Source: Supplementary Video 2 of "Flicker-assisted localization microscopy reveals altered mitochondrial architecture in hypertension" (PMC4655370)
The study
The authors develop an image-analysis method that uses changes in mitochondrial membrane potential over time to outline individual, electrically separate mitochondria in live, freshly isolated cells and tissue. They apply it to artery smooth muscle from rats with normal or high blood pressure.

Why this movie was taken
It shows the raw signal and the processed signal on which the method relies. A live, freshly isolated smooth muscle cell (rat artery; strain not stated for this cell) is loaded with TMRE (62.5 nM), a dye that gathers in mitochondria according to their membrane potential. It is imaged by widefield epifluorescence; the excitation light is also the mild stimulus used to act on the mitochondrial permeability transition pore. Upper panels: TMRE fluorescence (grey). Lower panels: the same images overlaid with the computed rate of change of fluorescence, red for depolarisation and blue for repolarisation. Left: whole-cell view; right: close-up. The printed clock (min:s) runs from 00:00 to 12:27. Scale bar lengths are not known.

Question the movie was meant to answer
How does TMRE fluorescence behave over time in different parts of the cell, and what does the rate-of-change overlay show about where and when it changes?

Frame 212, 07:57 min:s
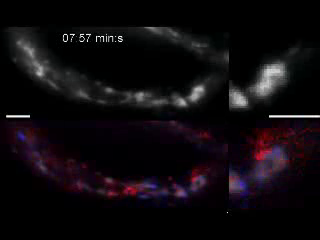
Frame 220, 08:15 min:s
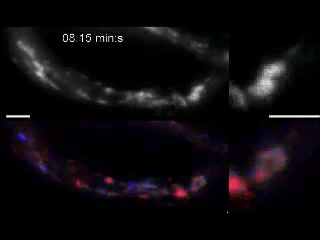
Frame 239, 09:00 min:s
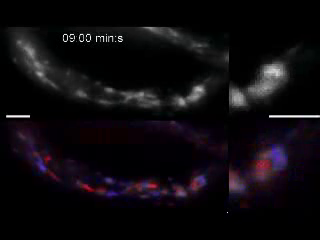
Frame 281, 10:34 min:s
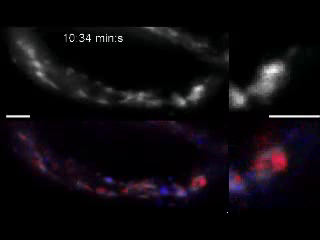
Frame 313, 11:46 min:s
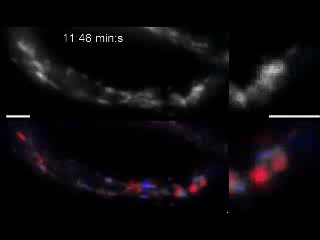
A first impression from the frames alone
Inner side and near lobe act as one unit for a while, but as opposites at other times. Seen: at 07:07 (frame 190) repolarisation covers inner side and near lobe as one continuous patch. At 07:25 (frame 199) both depolarise together as two separate spots with a quieter zone between. At 07:48 (frame 209) depolarisation again covers both continuously. At 12:09 (frame 322) they do the opposite: strong loss on the inner side, strong gain at the near lobe base. The notes also record divergence at 05:42, 06:31 and 08:06. Inference: electrical coupling between these units may change with time, for example through transient fusion or reversible inter-mitochondrial contact, instead of being fixed. Background knowledge: mitochondria in other cells can fuse transiently. If real, a single map of electrical borders averaged over the movie would hide it. A shared trigger, out-of-focus light or chance could give the same picture.

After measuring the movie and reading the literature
Five separate flickerers, no clear changing coupling
Two parts of a bright mitochondrial clump seem to flip between acting together and acting as opposites, but the clump is best described as five fixed, separately flickering mitochondria whose flickers sometimes fall in the same few seconds.

The first reader saw the inner side of the far lobe and the near lobe act as one around 07:07-07:48 and as opposites at 12:09, and proposed that their electrical coupling changes.

Three decisive tests cannot be run here: millisecond-scale simultaneity, matrix mixing, and repetition in another time series (the other movie is a static z-stack).

The overlay colours are present in 4 of 4 main frames; raw TMRE confirms 2 of 4 at the same sample (198 and 322). Of three further divergences listed, one is clear.

Component analysis of overlay and raw differences finds five compact units in a ring, matching Fig. 1e of the paper, which appears to show this same body as five electrically discrete mitochondria. The 'near lobe' is two of them. At 190 unit 4's partner is unit 3; at 198 it is unit 2 with unit 3 quiet; at 322 unit 2 opposes it. Part of the apparent switch is a change of partner.

The movie gives one image per 4.5 s, from a 10 Hz recording differentiated over 4 s. Separate events in one window look simultaneous.

One measurement goes against me: plain overlay ROIs of units 2 and 4 have a more variable windowed correlation than expected (p 0.017-0.067 by shuffling; 0.006-0.016 against independently shifted, re-mixed units), peaking in the claimed epoch. Fixed-unit blur does not explain that. But raw ROIs show nothing (p about 0.6), the effect loses significance after removing unit 3 and background, the epoch was chosen by eye from the same overlay, and many combinations were tested.

Other tests favour independence. Units 2-4 have 5 same-sign and 5 opposite coincident events (expected 4.9 and 4.8); units 3-4 have 5 and 6 (4.6 and 4.5). The burst of same-sign events is not unusual (p 0.35 and 0.12). Unmixed traces show ordinary windowed variability, with 70-77% power for a 12-sample epoch. Footprints learned outside the epoch fit it as well as the rest. Units 2-3, the most overlapped pair, co-vary slightly more than chance.

The paper reports independent flickering and warns of coincident depolarisation. Transient coupling is real elsewhere (PMC3981180). Seen: colours, five footprints, coincidences. Untested: their cause. Committed reading, for this one clump: independent flickers with chance coincidence; a minute of coupling remains possible at about 6%.

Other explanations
(1) Transient electrical coupling or fusion of unit 4 with unit 2 or 3 around 07:07-07:57, about 6%. For: overlay ROI 2-4 result (p 0.006-0.04). Against: no raw counterpart; unmixed raw epoch correlation 0.11 (2-4) and 0.13 (3-4); units 2 and 3 change without 4 in samples 93, 96 and 97; at 198 units 2 and 4 go while 3 between them does not.

(2) Shared local trigger (ROS or Ca2+), about 8%. For: known elsewhere; units 2-3 show excess same-sign overlay events (9 vs 4.3, p 0.02) and raw ROI 2-3 varies more than the independent model at window 20 (SD p 0.039, max p 0.006), though that maximum is near frame 281, outside the claimed epoch; overlay ROI 3-4 also has a high maximum (p 0.016) but near frame 49. Against: no same-sign excess in 2-4 or 3-4.

(3) Illumination, focus or drift, about 2%. Against: steady mean and position.

(4) Overlay processing (4 s step, colour compression; block edges visible) making 190 and 208 look continuous. A likely contributor, not separately proven; about 2% as the sole cause.

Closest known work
Nearest: PMC4655370 (source, opened): apparently the same body mapped as five separate mitochondria, independent flickers, coincidences acknowledged. Left over: only a windowed test of whether coupling changes, with a mostly negative result.

PMC3981180 (opened at passages): OPA1-dependent flashes spread between contiguous mitochondria without matrix protein exchange; synchronous opposite potential changes in about 50% of adjacent mitochondria. Real precedent for transient coupling; other cells, with genetic tests absent here.

PMC4151091 (opened at passages): time-varying inter-mitochondrial connectivity from TMRE in stressed cardiac myocytes; oscillating clusters, wavelet method.

PMC4967731 (opened at passages): same method in ageing; organelles treated as fixed covariance regions.

PMC3359327 and PMC4332397: abstracts only, not opened.

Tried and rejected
- Treating 332 frames as independent: only about 166 distinct images.
- Global correlation of ICA time courses: ICA forces low correlation, so ROI traces were tested too.
- My first claim that blur from unit 3 explains the overlay ROI 2-4 result: rejected, since independent units re-mixed through their footprints reach it in only 0.6-1.6% of runs.
- Overlay ROI 2-4 as evidence of coupling: not accepted, because it is absent in raw and selected after the fact. Weak point of the comparison: only 13 other pairs, 15% of them nominally significant, which suggests either mild real co-variation or a liberal shuffle.
- Frame 322 as an opposite-direction event: opposite events are no more frequent than chance.
- First windowed-correlation run gave no output; rerun as a check.

